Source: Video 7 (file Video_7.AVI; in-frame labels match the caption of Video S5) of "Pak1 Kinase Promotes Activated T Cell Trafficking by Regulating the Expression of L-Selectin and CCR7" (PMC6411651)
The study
The authors delete the kinase Pak1 in mouse T cells and test what it does in the trafficking of T cells to lymph nodes, using adoptive transfer into C57BL/6 mice and two-photon intravital microscopy.

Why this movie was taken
It compares two groups of activated CD4+ T cells (blasts), both Pak1(T)-/-: untreated (red) and cultured with TMI-1, an inhibitor of the protease ADAM17 (yellow). The cells were dye-labelled, mixed equally and injected into the tail vein; the surgically exposed inguinal lymph node of the anaesthetised recipient was imaged. Cyan marks high endothelial venules (HEV), labelled with anti-PNAd antibody. Single panel; the first frame is a label card. Scale bar 50 µm. The printed clock (min:s) reads 19:54 at the last frame; the interval between frames and the time after injection are not stated for this movie.

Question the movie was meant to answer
How do untreated and TMI-1-treated Pak1-deficient T cells compare in their numbers, positions and movement in the lymph node?

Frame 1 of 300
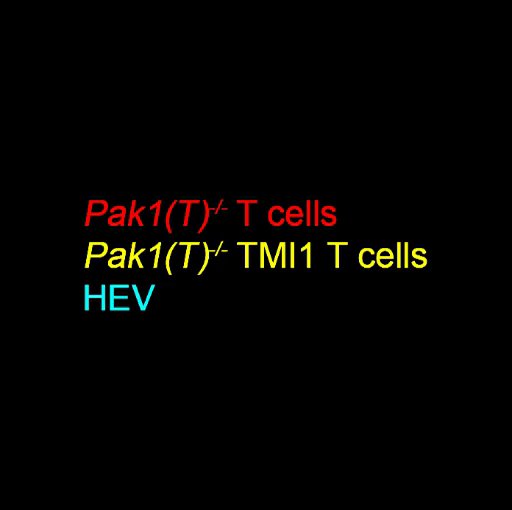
Blood-borne T cells enter a lymph node through high endothelial venules (HEVs), whose plump endothelial cells display PNAd, the sulphated sugar ligand that is labelled here. From other work, L-selectin (CD62L) on T-cell microvilli tethers to PNAd and lets the cell roll; CCR7 then senses CCL21 on the endothelium and activates the integrin LFA-1, so the cell arrests, crawls and crosses the wall. Inside, T cells crawl in an amoeboid way along the stromal network, using actin remodelling in which Pak1, a kinase downstream of Rac and Cdc42, may take part.

ADAM17 cuts L-selectin off the T-cell surface, especially after activation, so a blast that sheds too much should enter poorly. The experiment asks whether blocking this protease with TMI-1 changes how Pak1-deficient blasts home. If excess shedding is their problem, treated cells should probably outnumber untreated ones in the node; a defect in crawling itself might persist. Because the two groups were mixed equally and share one recipient, they meet the same vessels and chemokines. TMI-1 also inhibits other metalloproteases, so a difference would not by itself prove an L-selectin effect.

This frame is only the label card naming the two T-cell groups and the HEVs, so it shows nothing yet about cell numbers, positions or movement.

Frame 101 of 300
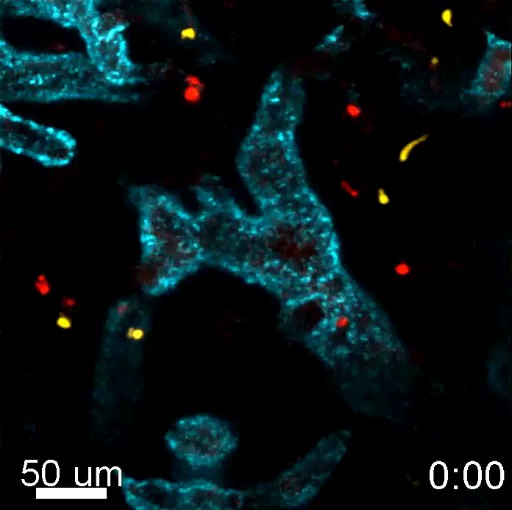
At the start of imaging, blasts of both groups have already reached the node, and most lie in the tissue between the HEVs, so Pak1-deficient cells can evidently leave the blood with or without TMI-1. PNAd outlines a branching HEV network with speckled walls. Roughly eight or nine untreated and seven treated cells are visible, close to the injected one-to-one mix. This small sample therefore gives no sign yet that blocking shedding raised entry, although one field cannot settle it.

One untreated cell overlaps the large HEV and one treated cell a fainter branch; each could be in the lumen, crossing the wall, or simply above or below it in the flattened view.

A treated cell near the large HEV is drawn out to about 25 µm with a thin tail, the polarised form of a crawling T cell, while most untreated cells are compact and one is elongated. Treated cells may be more motile, but shape alone is only a hint; tracking must test it.

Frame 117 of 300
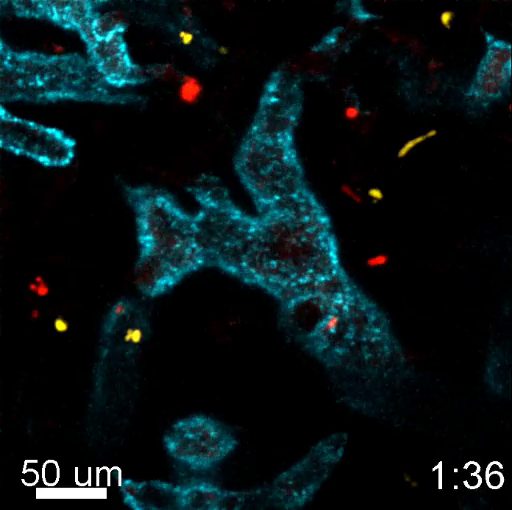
Most blasts of both groups barely move over this minute and a half, and the clearest crawlers are untreated. One, in the tissue beside the large HEV, first edges along slowly, then stretches and moves toward the vessel, covering about 18 µm, or roughly 12 µm/min. Rounding followed by elongation and faster travel fits stop-and-go amoeboid crawling driven by actin. A small, dim untreated body on the opposite side of that HEV, next to the multi-part untreated cell, goes further, about 25 µm at roughly 16 µm/min. Loss of Pak1 therefore does not abolish motility.

The long treated cell, which I suggested might be more motile, hardly shifts its body: it thins and extends its narrow end by several micrometres, perhaps reaching forward before the body follows. Its treated neighbour changes form and creeps only about 6 µm.

The untreated cell overlapping the large HEV elongates and shifts about 7 µm, far too slow for free flow; it is probably crawling on, within or beside the wall, but no crossing is visible. Cell numbers stay similar, so TMI-1 shows no clear advantage yet.

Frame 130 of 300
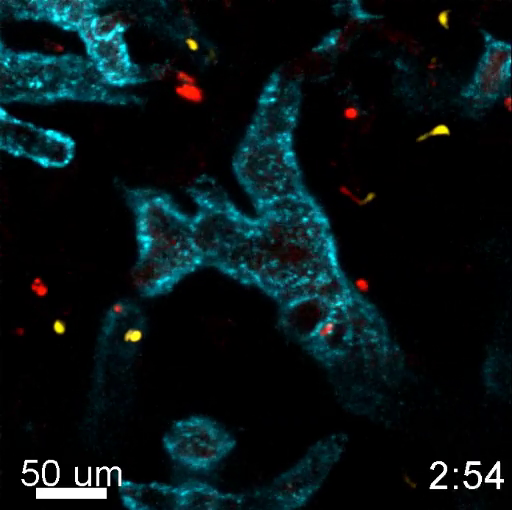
The long treated blast now moves its whole body: cytoplasm flows into the narrow end it had extended, that end swells into a bulb, and the rear thins and retracts. Its bulk advances about 19 µm in 78 s, roughly 15 µm/min, so the stretched shape was the extension phase of a slow stride. Rear retraction probably depends on myosin contraction.

The untreated crawler keeps pace, covering about 20 µm as it shortens, turns and then rounds up at the outer edge of the large HEV. It came from the tissue, so this is not entry, and contact with the wall is uncertain in the flattened view.

The other treated cell draws out into a thin curve that meets the stationary slender untreated cell, perhaps on a shared stromal fibre. Most remaining blasts move little, though the small untreated body on the far side of the HEV travels another 16 µm. Both groups thus contain movers and stallers, with no clear effect of TMI-1 on speed yet.

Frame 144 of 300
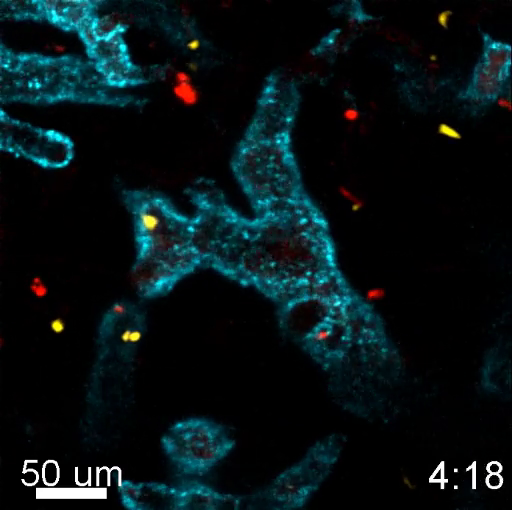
A treated blast suddenly appears at the side lobe of the large HEV, the first probable arrest from the blood in this movie. It is absent at 3:24. By 3:30 it is bright against the PNAd-bearing wall, with a faint streak beyond the lobe's edge that probably records its fast arrival. It then slows, shifting only about 8 µm by 4:18 and becoming more compact. This fast-then-slow pattern fits L-selectin capture followed by integrin-mediated sticking and crawling, though neither molecule is labelled. The cell stays over the vessel, so no exit is seen, and a rapid approach from another depth remains possible. One arrival cannot show that TMI-1 improves capture.

The treated crawler retracts its tail into a short wedge while its bulk advances about 9 µm, and the untreated crawler creeps about 11 µm along the HEV's outer edge, so the two keep similar pace. The curved treated cell fades to a spot, probably moving out of the imaged depth. Most others stay nearly still.

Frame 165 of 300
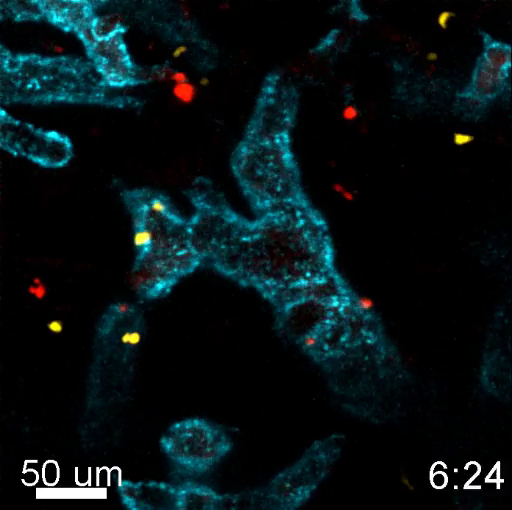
A second treated blast has probably stuck in the side lobe of the large HEV. It appears in one step between 4:48 and 4:54, next to the earlier arrival, which does not shrink, so the newcomer is unlikely to be a piece of it. It then stays almost still. So quick an onset followed by arrest fits capture from flowing blood better than slow crawling up from another depth, although no path of arrival is seen. The first cell creeps about 13 µm along the PNAd-rich margin, near 6 µm/min, which fits integrin-dependent crawling after arrest. It still overlaps the wall, so entry into tissue is not shown.

The untreated crawler hesitates outside the vessel, puts out a narrow process toward it, then shifts about 10 µm in the last 24 s until it overlaps the HEV edge. It may be entering the perivascular sheath or wall, or just passing at another depth. The other untreated cell over this vessel drifts about 10 µm to the opposite margin and dims.

The treated tissue crawler elongates, briefly forks, then shortens into a wedge, advancing about 11 µm, probably a choice between competing protrusions. Slow movers in both groups still give no clear TMI-1 effect on speed.

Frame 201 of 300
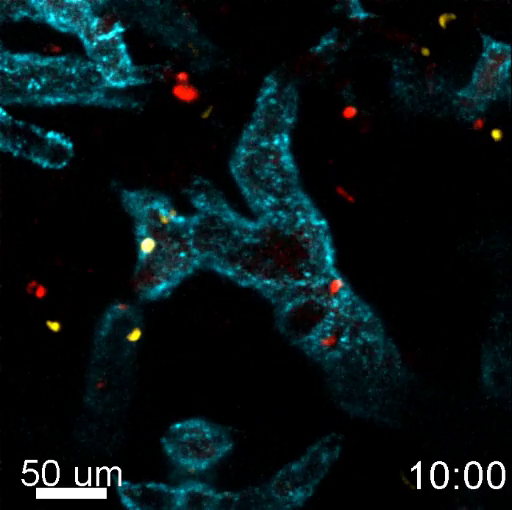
The smaller treated blast in the side lobe has begun what looks like passage through the HEV wall. It sits on the PNAd-bright rim until about 9:00, then stretches down the rim's inner face. By 9:48 to 10:00 it is two-lobed, with one lobe on each side of the rim and a pinch between. This is the shape expected of a cell threading a narrow gap between or through endothelial cells, although the flattened view cannot exclude passage above or below. The larger treated cell rounds up and shifts only about 6 µm.

Untreated blasts crawl along and over the same vessel. The one that came from the tissue stretches along the edge, then follows the wall for about 24 µm in 3.6 min, near 7 µm/min, which suits guidance by the wall or perivascular sheath. The other elongates, turns back about 13 µm and brightens, so its earlier dimming was not departure.

The treated tissue crawler jumps about 18 µm between 7:36 and 8:12, then pauses. A dim treated cell creeps past the large untreated mass by the neighbouring HEV, and an untreated blast enters view and travels about 24 µm. Stop-and-go crawling persists in both groups, with no clear TMI-1 effect on motility.

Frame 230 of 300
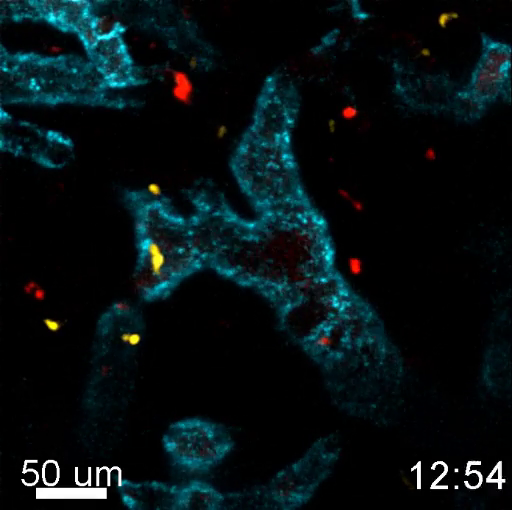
The treated blast that straddled the HEV rim completes its probable crossing. At 10:00 it still has a lobe on each side of the PNAd-bright line. The outer lobe then fills as the inner one empties, and by about 10:24 nearly the whole body lies outside. It does not leave at once: it slides about 8 µm along the rim's outer face until 11:48, near 6 µm/min, then stretches, trails a thin tail and lies rounded clear of the wall at 12:54. In other work, T cells take 1.5 ± 0.9 min to cross HEV endothelium and then crawl at about 5 µm/min in the channel beneath the perivascular sheath before a second crossing (PMC9715433). This sequence fits that two-step exit, though the sheath is unlabelled and the view is flattened. The larger treated cell stays in the lobe but spreads from round to a two-lobed form about 20 µm long, so it is probably polarising; a second overlapping cell is possible.

The untreated crawler comes off the opposite wall, tip first, and travels about 20 µm back into the tissue. Since it came from tissue, it probably skirted the perivascular side, and does not count as homing.

Another untreated blast covers about 40 µm, near 14 µm/min, leaving a neighbouring HEV, while the treated crawler leaves the field. One probable crossing still does not establish a TMI-1 effect.

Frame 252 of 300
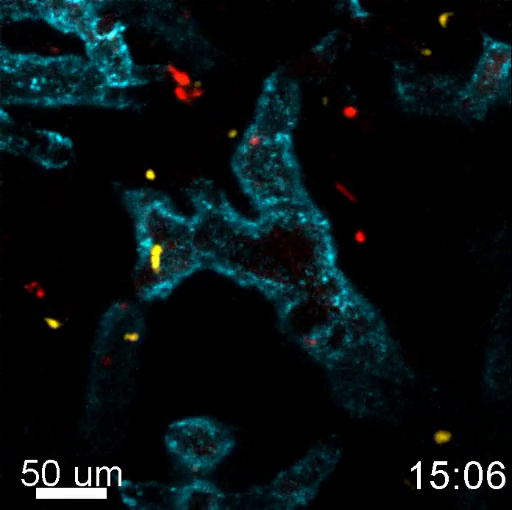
The probable treated emigrant keeps moving away from the large HEV, which strengthens the case for exit. It travels about 10 µm further from the PNAd margin (near 5 µm/min), leaving a clear gap and staying compact. The larger treated cell remains in the side lobe, two-lobed and almost fixed, so firm adhesion has not led to visible crossing.

A faint untreated signal appears over the upper arm of this HEV in one step between 14:54 and 15:00. So abrupt an onset suits a blast delivered by the blood, though it may also be flowing past or changing depth; persistence must decide. A treated cell appears just as abruptly, full-sized, between 14:18 and 14:24, in tissue away from any bright PNAd-positive wall, and then stays put. Crawling at about 10 µm/min moves a cell only about 1 µm in 6 s, so flow probably carried it, perhaps in an unlabelled vessel, unless the imaged depth jumped locally.

The dim treated crawler has meanwhile reached the outer edge of the upper arm. An untreated blast beside the large HEV crawls about 21 µm, near 10 µm/min. The large untreated mass by the neighbouring HEV separates into two main lobes; it may be two or more touching cells. TMI-1 still shows no clear effect on motility.

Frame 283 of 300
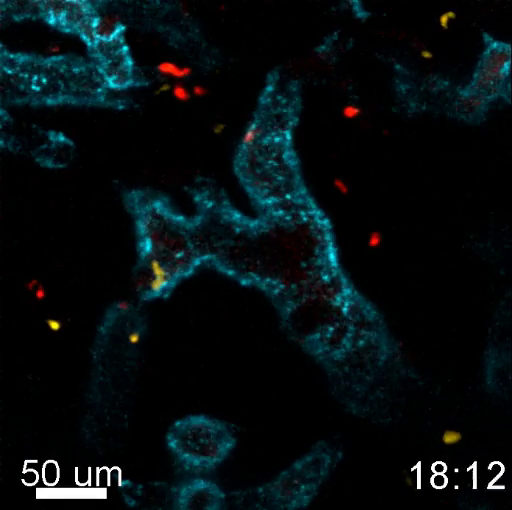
The larger treated blast, long stuck in the side lobe of the HEV, starts moving. Still almost fixed at 16:36, it sends a process toward the lobe's lower wall by 17:12, then shifts its bulk about 11 µm and becomes dim and branched by 18:12. It is probably crawling on the endothelium and probing for a way through, but it still overlaps the PNAd-rich wall, so exit is unproven.

The untreated signal on the upper arm persists for three minutes and moves only about 5 µm to the margin, which rules out free flow and fits adhesion. With its abrupt first appearance, this makes capture from blood likely without TMI-1 too, although no path of arrival was seen.

The probable treated emigrant stops, shrinks and dims from 15:24 and is gone by about 15:54, probably leaving the imaged depth; slight focal drift, suggested by the changed HEV outlines, could contribute. The dim treated crawler beside the upper arm turns back into the tissue without entering the vessel.

An untreated blast nears the large HEV, then reverses and crawls about 16 µm away, near 10 µm/min. The untreated mass resolves into three bodies, supporting touching cells. Treatment still confers no clear speed advantage.

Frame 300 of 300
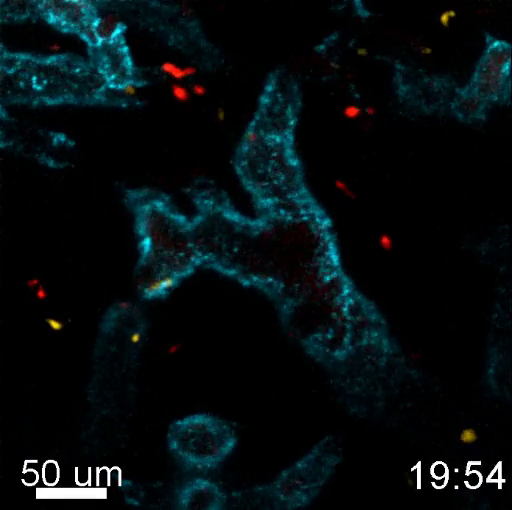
The treated blast in the side lobe settles onto the lobe's lower wall. Its branched body gathers there by 19:00, then flattens to a dim band about 18 µm long aligned with the PNAd margin, without emerging. It is probably crawling along the endothelium or wedging into it, perhaps seeking a crossing site. The untreated cell on the upper arm fades in place, so it probably left the imaged depth; its fate is unknown.

Out in the tissue, a faint untreated blast below the side lobe travels about 15 µm in the last minute, and the untreated crawler moves another 10 µm or so away from the large HEV. A treated cell far from that vessel, nearly still until 19:00, then moves about 10 µm. Others, including the untreated cluster, stay put.

About nine cells of each group remain visible, much as at the start. Pak1-deficient blasts thus adhere and crawl with or without TMI-1, although the treated group gave the only probable crossing. This field shows no clear treatment effect on number or speed; counting more fields and tracking would be needed, and without Pak1-sufficient cells it cannot reveal what losing Pak1 changes.

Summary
Pak1-deficient CD4+ blasts reach the node from blood through HEVs, then crawl through the tissue in short strides separated by pauses. In other work, L-selectin captures cells on PNAd, and chemokine-activated integrins hold them and support crossing. When imaging begins at 0:00, both groups already lie between the vessels. Movers in both elongate, push cytoplasm forward and retract the rear at roughly 5–16 µm/min, while many neighbours barely shift. A treated blast appears on the large HEV between 3:24 and 3:30, slows, and remains on its wall; by 19:54 it lies flattened along the lower margin, without visible exit. A second treated blast appears there between 4:48 and 4:54. It straddles the PNAd-bright rim from 9:48, lies outside by about 10:24, slides along the outer face until 11:48 and is clear of the wall at 12:54: the only probable crossing. It fits the known two-step exit, across endothelium and then along the perivascular channel (PMC9715433). An untreated signal appears over the upper arm between 14:54 and 15:00 and persists for minutes, consistent with adhesion. An untreated crawler from the tissue also follows this HEV's edge before moving away by 12:54.

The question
The movie answers this partly. Numbers look similar: eight or nine untreated and seven treated cells at frame 101, and about nine of each at frame 300. Both groups occupy tissue and overlap HEVs, and both contain crawlers (frames 101–130, 201–230) and stallers. On the large HEV, two treated cells and one untreated cell appear abruptly and stay, and one treated cell probably leaves (frames 136–252), but so few events cannot show better homing. I see no clear effect of TMI-1 on speed, though only the main movers could be followed. One flattened field, unknown time after injection and no Pak1-sufficient cells leave both rescue of entry and the Pak1 defect itself unresolved.

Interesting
1. One treated blast stays on the HEV for over 16 minutes, whereas its treated neighbour in the same lobe probably crosses after about five. Retained L-selectin might slow release, Pak1 loss might impair crossing, or the cell may wait in an HEV pocket, where lymphocytes can remain for many minutes (PMC6581778). The contrast shows that treatment and genotype alone do not fix the delay. The long stay is fairly certain; the cause is a guess. Three-dimensional dwell times in all four genotype-by-drug groups, plus shedding-resistant L-selectin, would test it.

2. Several blasts keep their place and odd shapes: a treated crescent from 2:54 to 19:54 and an untreated multi-part body. They could be tethered to stroma, dying, or engulfed by phagocytes. Stalling is clear, but its meaning is uncertain. Viability and macrophage markers would separate these possibilities.

3. Untreated bodies gather beside a neighbouring HEV, resolving from about two to three. This could mark an exit hotspot, cell-cell adhesion or contact with a dendritic cell; division is less likely but not excluded. Confidence is low. Dendritic-cell and nuclear labels, with mapping of clusters against HEVs, would help.

